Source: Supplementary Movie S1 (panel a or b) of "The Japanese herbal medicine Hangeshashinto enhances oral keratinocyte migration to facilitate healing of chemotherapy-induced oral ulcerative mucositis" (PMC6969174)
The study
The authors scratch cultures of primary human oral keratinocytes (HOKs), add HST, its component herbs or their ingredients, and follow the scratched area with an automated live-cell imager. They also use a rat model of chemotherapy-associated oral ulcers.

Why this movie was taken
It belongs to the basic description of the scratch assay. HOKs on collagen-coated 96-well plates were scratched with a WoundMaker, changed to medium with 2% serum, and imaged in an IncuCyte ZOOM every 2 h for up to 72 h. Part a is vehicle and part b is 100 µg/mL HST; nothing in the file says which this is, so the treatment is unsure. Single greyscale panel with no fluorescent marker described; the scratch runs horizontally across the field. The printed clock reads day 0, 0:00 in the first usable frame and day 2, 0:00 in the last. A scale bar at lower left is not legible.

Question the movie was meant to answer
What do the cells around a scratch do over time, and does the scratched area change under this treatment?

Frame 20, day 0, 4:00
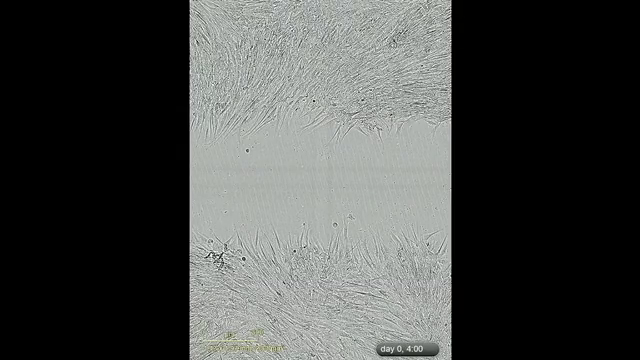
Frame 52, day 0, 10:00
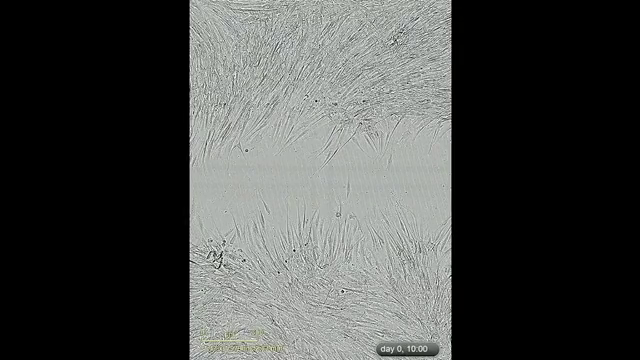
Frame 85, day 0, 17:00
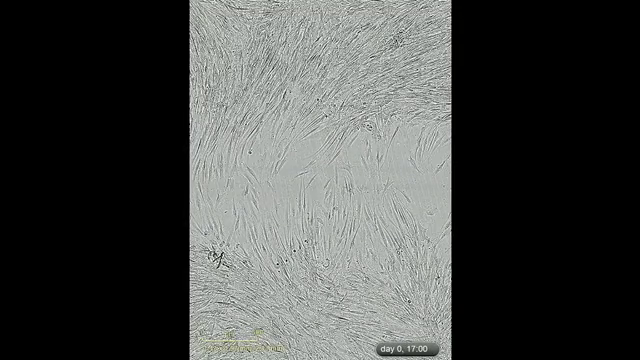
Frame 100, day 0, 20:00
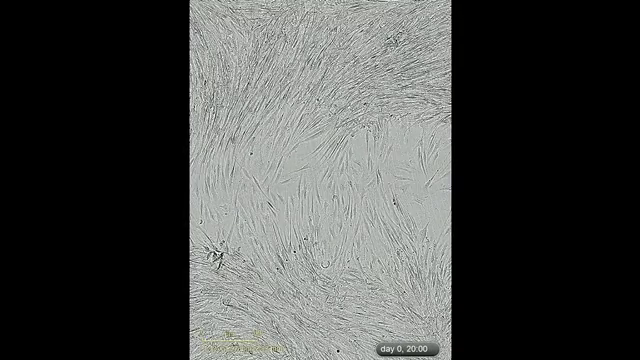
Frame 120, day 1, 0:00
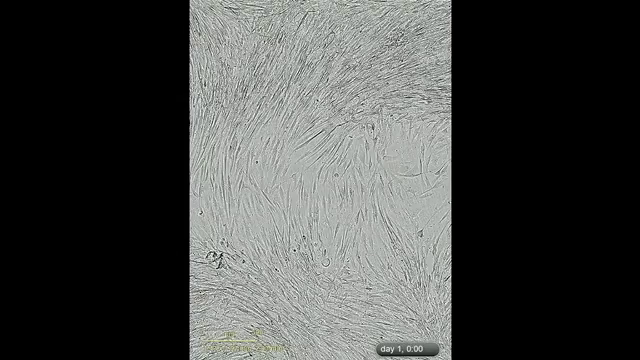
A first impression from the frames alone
Cell orientation at wounding predicts which stretch of edge closes and which stays pinned for two days. Frames: the half whose cells pointed at the gap slides out within hours and bridges it. The half whose cells ran along the edge keeps a nearly straight, dense margin for 48 h, and only a fringe of separate cells forms in front of it. Known: spindle cells move mainly along their long axis. Inference: a tangential bundle is a mechanical and polarity barrier, so local nematic order, and not only motility or treatment, can set closure in a scratch assay. This would also be a hidden source of variance between wells.

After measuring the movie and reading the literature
Edge cells facing a scratch enter it sooner
On one edge of one scratched cell sheet, the stretch whose spindle-shaped cells pointed at the gap filled it hours sooner than the stretch whose cells lay along the cut, but the lead in covered area was mostly gone by a day and a half and the other three edges show it only weakly.

Two things come first. The tests this idea needs, replicate wells and sheets scratched along or across a known alignment, cannot be run on two movies. And the one independence test that can be run went against it: on the edge that shows the effect, cell angle and left-right position are almost the same variable (rho -0.96), and controlling for position leaves little (0.14-0.21 at 10-12 h).

What is seen is real. The cells are long spindles in swirling aligned patches. On the upper edge of the main movie the cut exposes cells pointing into the gap on the left (64 degrees) and cells lying along it on the right (5 degrees). By 12 h the left half-gap is 0.72 covered and the right 0.41. The strip ahead of the edge is half filled at 7-8 h on the far left and at 15-26 h on the right. The right-hand dense margin stays in place for 48 h while the left one moves down; in front of it separate cells stand across the gap. But the right side is not unclosed: its coverage is 0.97 by 36 h. It is late and sparse, with a fixed dense border.

Does angle predict closure elsewhere? At 12 h, 14 of 22 steep bins and 18 of 42 tangential bins beat their edge's median. The pooled correlation over four edges is 0.41 at 10 h and 0.33 at 12 h, but without the striking edge it is 0.29 (p 0.013) and 0.16 (p 0.11), then none at 24 h. The lower edge of the same well turns negative by 24 h. Vehicle margins stay put at many angles.

The reading I keep is a head start on one edge: spindles move along their axis, and cells lying along the cut must turn first. The turning is inferred. On that edge it survives a density control (0.63-0.73), though density also keeps a correlation of its own (-0.46 to -0.53). A mechanical or polarity barrier is untested.

Fig 1a shows these fields: main is 100 ug/mL HST, the other vehicle. The vehicle edges are more tangential (12/16 and 9/16 bins against 6/16 and 4/16), yet at tangential bins alone 24 h coverage is 0.92 in HST and 0.43 in vehicle. Angle does not explain the drug effect. No passage found mentions orientation.

Faster spreading along the cell axis is known from nanofibre and silk substrates. What is left is a spontaneous, unpatterned example in one well: a fair reason to check 0 h angle in replicate wells, not a finding yet.

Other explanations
1. Some other left-right gradient on that edge (scratch damage, local thickness, out-of-view flow), or chance alignment of two smooth gradients: about 30%. For: position control removes the correlation; a debris clump sits mid-right. Against: weak 10 h signal in the other three edges.
2. Density behind the edge: about 10% as sole cause. For: rho -0.70 with 10 h coverage, -0.53 after orientation is controlled. Against: orientation also survives density control, and vehicle signs differ (-0.09, 0.29). Texture is an imperfect stand-in for density.
3. Mechanical barrier by the tangential bundle: about 10%, compatible with 60% above. For: step stays. Against: cells leave across it; vehicle margins are pinned at non-tangential places too.
4. Treatment sets the between-well difference (not the within-edge contrast), >90%: tangential bins (<30 deg) are 0.92 covered at 24 h in HST (10 bins) and 0.43 in vehicle (21 bins); steep bins (>60 deg) 0.93 (12) and 0.58 (5). One well each; relies on the paper's replicates (Fig 1b).
5. Drift, focus or repeated-frame artefact: <3%.

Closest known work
Nearest: PMC5218412 (opened at passages): fibroblasts on aligned nanofibres close a circular gap as an ellipse, faster along the long axis. Same: anisotropic closure along cell axis. Differs: alignment imposed by the substrate, also inside the gap. Left as new: a spontaneous, unpatterned orientation contrast within one edge, in one well.
PMC3504005 (opened at passages): epithelial sheets spread faster along than across silk features, leader cells only in the parallel case; imposed topography.
PMC2995739 (opened at passages): elongated ligament fibroblasts migrate along grooves; no wound.
PMC9794538 (opened at passages): 3T3 scratch, orientation toward the wound after red light; an outcome, not a 0 h predictor.
PMC10372565 (opened at passages): fibroblast order and defects on ridges; no scratch.
PMC7991799 (opened at passages): scratch-assay timing; only passage returned concerns the 5-12 h linear window, nothing on orientation.
PMC4506581 (abstract only): motility and proliferation model of IncuCyte ZOOM assays.
Ten title/abstract searches found none regressing local closure on spontaneous 0 h edge angle; that is not proof of absence.

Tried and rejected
Block-matching flow failed its positive control (near-zero vectors where cells plainly cross the gap) and is not used. Automatic steepest-step tracking jumped between margin and single cells; only zone levels and the kymograph are used. 0 h edge detection was caught by debris in the main lower left and a patch in the other lower right; repeated with median-smoothed edges and 18 settings of bin, depth and readout: pooled 8 and 12 h values stay positive, but single edges sometimes go to zero or slightly negative at 12 h and the lower main edge is negative at 47 h in all settings. Pooled 24 h results depend on readout: coverage p 0.06-0.30, texture p 0.004-0.07. The first statement that the pooled early effect is above chance was narrowed after leaving out the main upper edge (12 h p 0.11). That orientation explains the HST effect was rejected.

